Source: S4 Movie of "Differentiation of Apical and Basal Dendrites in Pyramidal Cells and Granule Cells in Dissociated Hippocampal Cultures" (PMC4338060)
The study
The authors grow dissociated hippocampal neurons from newborn (P0) mice and use staining and long-term live imaging to follow how pyramidal and granule cells develop their dendrites. They call the longest dendrite of a neuron the principal dendrite and the others minor dendrites.

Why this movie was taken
It tests a role for the position of the Golgi apparatus. The neuron overexpresses the Golgi protein GRASP65 fused to GFP, used to disturb Golgi localization. Cells were transfected at day 4 in vitro and filmed from day 5, at 37°C on a spinning-disc confocal microscope. TdTomato fills the cell and shows its shape; here it appears dark on a light grey background. The GRASP65-GFP signal is not mentioned in the caption for this movie. Single panel, one central neuron; whether it is a pyramidal or granule cell is not stated. The printed clock runs from 0.0 to 41.0 hr, with 83 frames, so about 30 min per frame. No scale is given.

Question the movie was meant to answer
How do the dendrites of a neuron overexpressing GRASP65 behave over time, in their movement and in their lengths relative to one another?

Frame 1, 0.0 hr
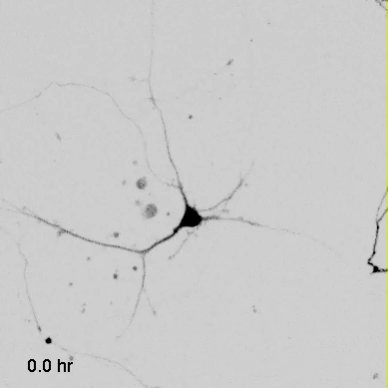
The neuron, in its fifth day in culture, has already broken symmetry and carries several dendrites of unequal size. TdTomato fills its cytoplasm, so darkness roughly tracks the volume of each process. The stoutest dendrite tapers out of the soma and forks into a long, thick branch and a thinner one. A second long dendrite leaves another corner of the soma, and a few thinner minor dendrites, some bearing short filopodia-like side processes, emerge from the opposite side and underside. A very fine, long process arises near the base of the second dendrite and is probably the axon, although no axonal marker confirms this. Another fine process crosses beyond the second dendrite and ends in a growth-cone-like tip.

Dendrites grow by extending microtubules and adding membrane, much of it supplied by the Golgi, while actin-driven tips explore and retract. In other work on hippocampal and cortical pyramidal neurons, Golgi outposts favour the apical or longest dendrite, and overexpressing GRASP65 disperses Golgi into several dendrites and makes the arbor less polarised (PMC4595659). The Golgi itself is not visible here, so its position must be taken on trust.

The test is whether the stout dendrite keeps its lead as the principal dendrite, or whether the dendrites converge or swap ranks. One frame shows the starting hierarchy but no dynamics.

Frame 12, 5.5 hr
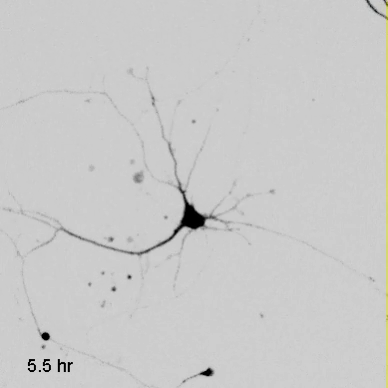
The neuron is redistributing its arbor by adding and withdrawing neurites rather than growing uniformly. On the stout dendrite, a short side process grows into a branch that reaches a neighbouring cell's neurite by 2.0 hr and is still there at 5.5 hr, so the encounter probably holds it by adhesion, although contact is unproven. The shaft beyond it splits into several thin arms. The proximal fork instead fades as its lower branch thins and partly withdraws, and the shaft straightens into a smooth curve, probably as tension from that branch drops. A transient shoot beside the fork, present by 2.0–3.0 hr, does not become established.

The second dendrite has lost its fine distal extension and ends in small forked tips, while a new thin process emerges near its base from about 3.5 hr. Minor dendrites opposite and beneath the soma branch or lengthen, and one slender process advances unevenly to the field edge. The fine process crossing the second dendrite advances almost two soma diameters per half hour and reaches the field edge by 1.0 hr, faster than any dendrite here and more like an axonal growth cone.

Local gains and losses fit actin-driven exploration with selective microtubule stabilisation. The stout dendrite remains thickest; without a control cell, none of this can be pinned on GRASP65.

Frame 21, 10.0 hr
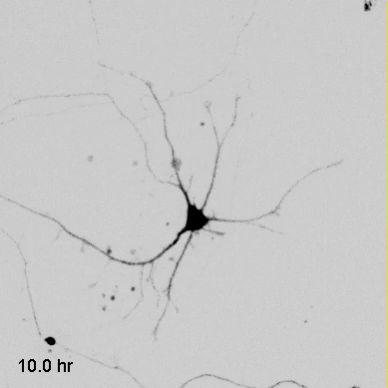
The neuron is shifting growth toward its minor dendrites, so the gap between them and the stout dendrite is narrowing. The underside process elongates from about 6 hr, then thickens and branches distally, which suggests that microtubules and cytoplasm have filled a once-exploratory neurite. A new dendrite leaves the soma beside the second dendrite by 7 hr and later forks, while the thin process that had emerged at that dendrite's base shrinks to a stub. Opposite the stout dendrite, one branch extends far outward and thickens; the slender process that had reached the field edge pulls back, mostly after 8.5 hr.

The stout dendrite's side branch lets go of the neighbouring neurite between 7.0 and 7.5 hr and then withdraws, so about five hours beside it did not stabilise the branch. Its outer shaft thins, though it still runs out of view and keeps its lead. The second dendrite sends out a thin outer extension by 9.0 hr as its shaft thins, probably spreading existing cytoplasm over more length.

This pairing of gains and losses suggests competition for shared tubulin and membrane. More evenly spread Golgi delivery could favour it, but the movie does not show that.

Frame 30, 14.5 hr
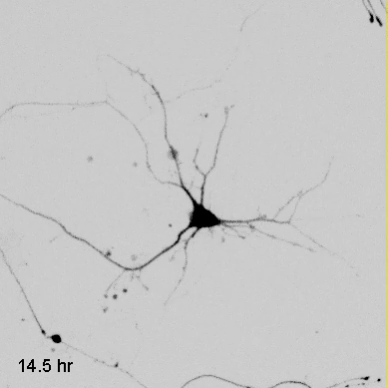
The neuron is redirecting growth among its minor dendrites, and the gain made by the underside dendrite proves reversible. That dendrite lengthens until about 11.5–12 hr, then thins and shortens by 14.5 hr, so its earlier thickening did not mean lasting stabilisation.

Meanwhile the dendrite opposite the stout one thickens near its base and, after 13 hr, rebuilds its outer part into several branches. A short process beneath it elongates into a long, thin neurite. The soma shifts and tapers toward this side, perhaps because of traction from these neurites or microtubules and cytoplasm moving into their base. The dendrite beside the second one loses an outer arm, then forms a new fork nearer the soma by 13 hr.

The stout dendrite kinks where side branches grow, and the bend softens as they shrink, supporting the earlier tension idea. It remains thickest and still runs out of view, so no rank swap is evident.

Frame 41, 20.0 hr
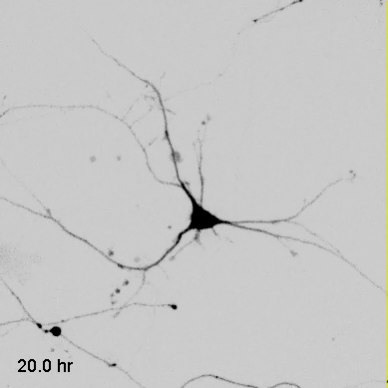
The neuron is building up its second dendrite and the lower neurite opposite the stout one, while the underside dendrite fails to consolidate. The second dendrite lengthens, darkens along its shaft and sprouts short side processes, while the stout shaft does not darken; by 20 hr the second dendrite is at least as thick as the stout one close to the soma. Cytoplasm is therefore probably being invested in it, rather than the whole cell simply gaining reporter.

The lower neurite reaches the field edge at about 16.0 hr, pulls back around 17–18 hr, then thickens and runs out of view again by 20 hr, rivalling the upper dendrite beside it. Thickening after a setback suggests that microtubules and cytoplasm have followed the exploring tip.

The underside dendrite collapses by 15.5 hr, regrows with a swollen tip by 19 hr, and is a stub again at 20 hr. The dendrite beside the second one loses its longer arm by 16.5 hr, while its other arm extends and then shortens. These reversals suggest local cytoskeletal instability.

Farther out the stout dendrite is still the thicker, and it leaves the field, so a swap in length cannot be judged. The probable axon persists. A neurite from outside the field arrives after 17 hr and reaches a side branch of the stout dendrite; contact is unproven.

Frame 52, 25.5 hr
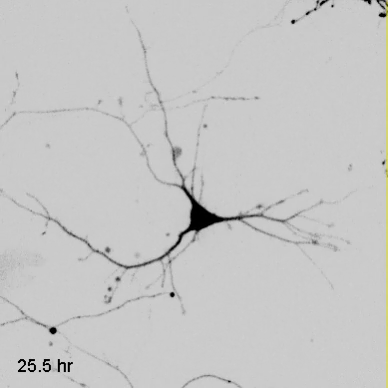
The neuron is remodelling two of its dendrites by pruning tips and then choosing new ones. The second dendrite loses its old outer arm after 20 hr and forms a tuft of short branches by 22–23 hr. One branch then elongates quickly, nearly reaching the field edge, while the shaft straightens and thins. Probably one arm retained microtubules and drew on material already in the shaft.

Opposite the stout dendrite, the lower neurite withdraws its thin outer end back into view between 23.5 and 24.0 hr and ends in a spray of short branches, so its thickening at 20 hr did not mean lasting stabilisation. The upper dendrite branches too, and their common stem thickens and lengthens, moving the fork outward.

From about 22 hr the probable axon appears to extend another fine collateral across the second dendrite, beside one already crossing there. A shoot next to the second dendrite, present by 21 hr, outgrows the older neurite, which shrinks, and a shoot there reaches this collateral by 25.5 hr; contact is unproven.

The stout dendrite turns over thin side branches, and its outer arms shorten or thin toward the field edge from 25 hr, so its hidden end may lie close by. Relative lengths remain unresolved.

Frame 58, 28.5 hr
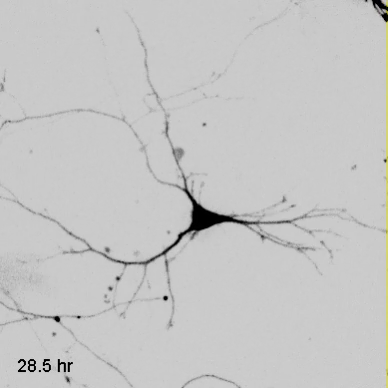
The neuron is investing in the dendrite opposite the stout one while it abandons another minor dendrite. The soma tapers further into that dendrite's thickening stem, and a new shoot near its base, visible by 26 hr, elongates alongside the lower neurite. One distal arm of the upper dendrite reaches the field edge by 28.5 hr. Near the soma the stem is now at least as thick as the stout shaft, although the stout shaft remains thicker farther out. Microtubules and cytoplasm are probably filling the stem while its tips keep exploring.

The second dendrite's new arm reaches the field edge by 26.0 hr. Its visible length is then within about 5% of the stout dendrite's, whose outer end is thin where it leaves view, but both ends are hidden. Next to it, the shoot that had reached the axonal collateral collapses to a stub, mostly between 27 and 27.5 hr, and small sprouts beneath the soma also withdraw. Meeting the collateral therefore gave no lasting stability.

The stout dendrite loses its distal fork by about 27.5 hr but extends a new side branch nearer the soma, and two downward branches lengthen. From the probable axon, one collateral fades distally while a fine new branch advances about one soma diameter per half hour after 27 hr, its tip resembling a growth cone.

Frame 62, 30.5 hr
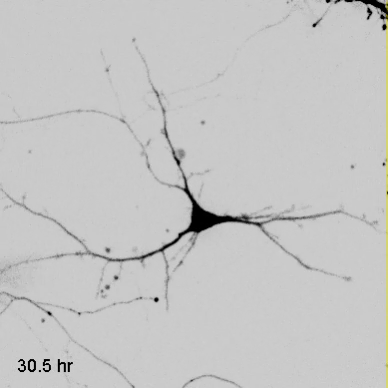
The neuron is simplifying the dendrite opposite the stout one, replacing a spray of thin neurites with two main arms. Its lower neurites resolve by 30.0–30.5 hr into a smoother, thicker arm that reaches farther out, while small distal branches on the upper arm disappear and its shaft straightens. Microtubules have probably entered the surviving arms, with material recovered from pruned branches helping to feed them. The shoots above their shared stem shorten or fold down alongside the stem and upper arm by 29.0–29.5 hr, so bundled neurites may contribute to its thickness, which now about equals that of the stout shaft at the same distance from the soma.

The stout dendrite extends its new side branch to the field edge, turning it into a substantial fork, while downward branches vanish or shorten. It still leaves view, so ranks in length stay unresolved. The second dendrite retracts until 30.0 hr, then partly regrows as its shaft darkens, suggesting returned cytoplasm. New sprouts beneath the soma, from 29.0 hr, show that withdrawal there was temporary. The probable axon's fast new branch stalls, then pulls back by 30.5 hr.

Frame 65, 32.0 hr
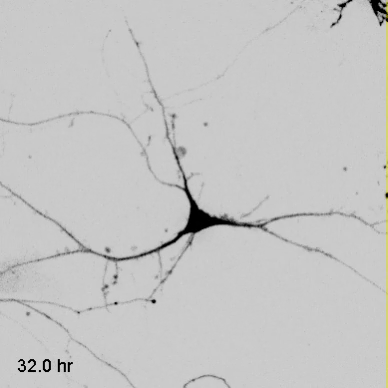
The neuron is elongating its minor dendrites, apparently faster than it can fill them. Opposite the stout dendrite, the lower arm reaches the field edge by 31.5 hr and leaves view, thinning and straightening as it goes. Its tip is probably pulling the shaft taut and spreading existing cytoplasm over more length. The upper arm also reaches the edge, forked near its end. Most shoots above their stem collapse by 31.0 hr, although one regrows and lengthens. The stem now matches or slightly exceeds the stout shaft in thickness, so the stout dendrite no longer leads by that measure near the soma.

The second dendrite extends too, its shaft thinning as a new side branch appears by 31.5 hr.

Beneath the soma, one sprout outgrows its neighbours and reaches the swollen end of the incoming neurite by 31.5 hr, remaining beside it at 32.0 hr. The stout dendrite's nearby downward branch crosses this sprout at 31.0 hr and shortens until it ends against the sprout at 32.0 hr. Adhesion could hold these processes together, but neither contact is proven.

With both the stout dendrite and its opponent leaving view, relative lengths cannot be judged.

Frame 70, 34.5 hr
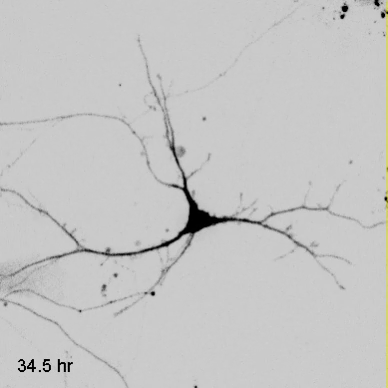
The neuron is pulling in overextended tips and rebuilding branches closer to the soma. Opposite the stout dendrite, the lower arm loses its thin outer stretch, mostly between 33.5 and 34.0 hr, and ends in view as a thicker, forked shaft. Its advance had therefore outrun stabilisation, and the withdrawn cytoplasm probably refills the shaft. The upper arm still reaches the edge but kinks where two side branches grow.

The second dendrite's tip shortens while its side branch elongates alongside, narrowing their difference; a basal branch lengthens too. Beneath the soma, the sprout grows past the incoming neurite's swollen end by 32.5 hr, so any adhesion there did not stop it.

The stout dendrite is changing its own hierarchy: just past the fork, its newer arm becomes darker than the original shaft by 33.5 hr, so the newer arm is probably receiving more cytoplasm. Its outer downward branches are lost, leaving beaded remnants, and its bend flattens, consistent with released tension. The stout shaft is again slightly thicker than the opposite stem; it leaves view, so lengths remain unresolved. A faintly labelled flat cell, probably glial, lies beneath the fork's newer arm.

A neighbouring cell breaks into rounded fragments from about 33.0 hr, probably dying, so culture stress may contribute to retraction.

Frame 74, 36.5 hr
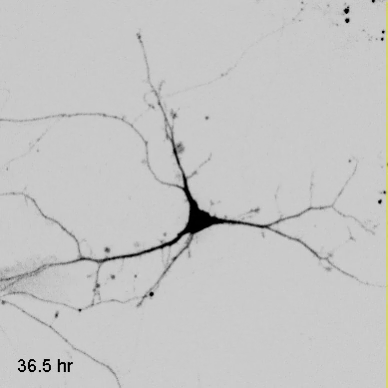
The neuron is exchanging branches within each dendrite, and one regrown branch appears to pull on its parent. A downward stub on the stout dendrite elongates steadily, reaching remnants of the lost branches by 35.5 hr and the incoming neurite by 36.5 hr. The shaft already angles down at the branch base by 35.5–36.0 hr, before the neurite is reached, so the tip is probably gripping the remnants or the substrate. By 36.5 hr the incoming neurite also bows upward near the meeting point, which suggests adhesion and tension there too, though not a synapse.

Opposite it, the lower arm sheds its side branches and advances as a thin tip to the field edge by 36.0 hr. The upper arm's outer end withdraws slightly from the edge as its side branches lengthen. The second dendrite loses the side branch that had nearly caught it, mostly by 36.0 hr, but keeps its main tip. The sprout beneath the soma shortens and its shaft darkens, probably as cytoplasm returns.

Local competition for microtubules and membrane could explain these trades. The stout dendrite is thickest again and leaves view, so ranks in length remain unresolved.

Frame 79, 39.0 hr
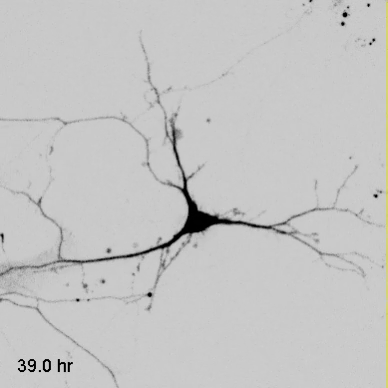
The neuron's neurites are again meeting one another, and some of these meetings appear to carry tension. The probable axon sends out a collateral from about 37.5 hr; its swollen, growth-cone-like tip descends and by 39.0 hr reaches the original arm of the stout dendrite, which now looks like an upper side branch. Both parents bend slightly toward this bridge, suggesting adhesion and pulling, though not a synapse. That arm's base also slides outward along the shaft, but it does so mostly before the collateral arrives. The flat, probably glial cell is meanwhile spreading up between the arms, so its traction, or zippering of the arms, could equally move the fork.

The stout dendrite's downward branch thins to remnants by 39.0 hr as its shaft and the incoming neurite straighten, supporting the earlier tension idea. Nearer the soma, another branch of the stout dendrite, which had met the sprout beneath the soma before, joins it in a clear Y by 38.0 hr and may be zippering along it.

Opposite, the lower arm replaces its single outer tip with several thin branches, while the upper arm regains the field edge. The second dendrite's thick shaft ends in a short tuft as its long arm thins, probably reflecting redistributed cytoplasm. The stout dendrite still leaves view, so ranks in length remain unresolved.

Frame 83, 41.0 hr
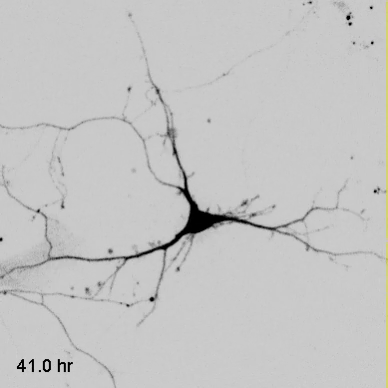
The neuron ends the movie still exchanging branches. Beneath the soma, the stout dendrite's branch thickens into a single shaft by 40.0–40.5 hr, while the sprout it had joined fades. The outer stretch now continues from the stout dendrite and passes the incoming neurite's swollen end. The branch probably used the sprout as a track, which supports zippering, though fusion is unproven. Two other downward branches lengthen on the stout dendrite.

Opposite, the lower arm resolves its spray into one long tip that reaches the field edge by 40.5 hr, as the upper arm withdraws and shoots near the stem extend. The second dendrite prunes its tuft, and its long arm advances mainly after 40.5 hr. The probable axon's collateral crosses the stout dendrite's original arm by 39.5 hr, then pulls back slightly as another descends, so contact did not arrest it. The flat cell's veil now fans across the fork.

Over 41 hours, minor dendrites repeatedly gained and lost length. The stout shaft's label roughly doubled, so rising reporter may darken the whole cell, but the opposite stem rose from about one fifth to four fifths of the stout shaft and briefly equalled it. The stout dendrite is the thickest at the end, but only modestly so. Its unseen end leaves relative lengths unresolved, and with no untreated cell in this movie, GRASP65's role remains untested here.

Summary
A dendrite lengthens lastingly only when microtubules, cytoplasm and membrane follow its exploring tip; otherwise the tip is withdrawn. This neuron already had unequal dendrites at 0.0 hr, the stoutest one leaving the field, and it then remodelled continuously rather than growing uniformly. By 10.0 hr growth had shifted toward minor dendrites, but several gains reversed: the underside dendrite was a stub by 20.0 hr, and the fork beside the second dendrite (14.5 hr) had gone by 20.0 hr. The second dendrite repeatedly lost and rebuilt its outer arms.

The most lasting minor-dendrite gain was opposite the stout dendrite. Its thin processes at 0.0 hr became a branched dendrite on a thick stem by 28.5 hr and two main arms by 30.5 hr, although their tips kept advancing and retreating. The stout dendrite also reordered itself: a side branch new at 28.5 hr was darker than the original shaft just past the fork by 34.5 hr. Competition for shared tubulin and membrane probably links these gains and losses, but TdTomato shows only cell volume. Its signal in the stout shaft also roughly doubled by 41.0 hr, perhaps from rising expression, so comparisons between dendrites are safer than darkening alone.

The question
The movie answers partly. Movement is clear: all visible dendrites extend, retract and branch, and minor dendrites change order among themselves (14.5, 28.5, 34.5 and 41.0 hr). The stout dendrite's lead in thickness shrinks. The second dendrite is at least as thick close to the soma at about 20.0 hr. The stem of the opposite dendrite rises from about one fifth of the stout shaft's label in the first hours to equal or slightly more at 30.5–32.0 hr, then about four fifths at the end. Visible lengths converge too: the second dendrite reaches the field edge by 26.0 hr, its visible path within about 5% of the stout one's, and arms of the opposite dendrite reach or pass the edge at 28.5, 32.0, 34.5 and 41.0 hr. Because the stout dendrite's end is out of view, neither a lasting lead nor a swap in length can be shown.

Several comparable dendrites fit earlier work in which GRASP65 overexpression dispersed the Golgi and reduced arbor polarity (PMC4595659). However, in the same study's GFP-only movie from day 4, a pyramidal and a granule cell also collapse long dendrites and raise new ones within hours, whereas the day-7 cells keep one principal dendrite throughout. Restlessness at this age is therefore not by itself a GRASP65 effect, and with no visible Golgi and no matched control the cause stays open.

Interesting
1. Branch points travel outward. The stout dendrite's fork lies farther from the soma at 41.0 than at 34.5 hr, and the opposite dendrite's fork shifts similarly. Arms may zipper together, tension may drag the junction, or the flat, probably glial cell spreading across the stout fork may move it. The movement is fairly certain, the mechanism is not. Laser-cutting one arm and imaging microtubules, membrane and the flat cell would separate these.

2. A branch of the stout dendrite meets a sprout beneath the soma from 31.0 hr, joins it clearly by 38.0 hr and replaces it along the same route by 41.0 hr. Sister neurites may serve as tracks, whereas in other neurons self-avoidance separates them (PMC4548410). Confidence is moderate, since overlap could mimic contact. Two-colour membrane labelling, electron microscopy and blocking adhesion molecules would test it.

3. Meetings between neurites rarely last. The stout dendrite's side branch leaves a neighbour's neurite after about five hours (2.0 to 7.0 hr), and a shoot that reaches an axonal collateral at 25.5 hr collapses by 27.5 hr. Failed synaptic contact is one guess. Imaging adhesion and synaptic markers during such meetings would test it.

4. The soma tapers into the opposite dendrite as its stem thickens (0.0 to 28.5 hr). The taper is clear; that Golgi or microtubules enter there is a guess. Imaging GRASP65-GFP with a second Golgi marker and EB3, beside GFP-only controls, would test it.

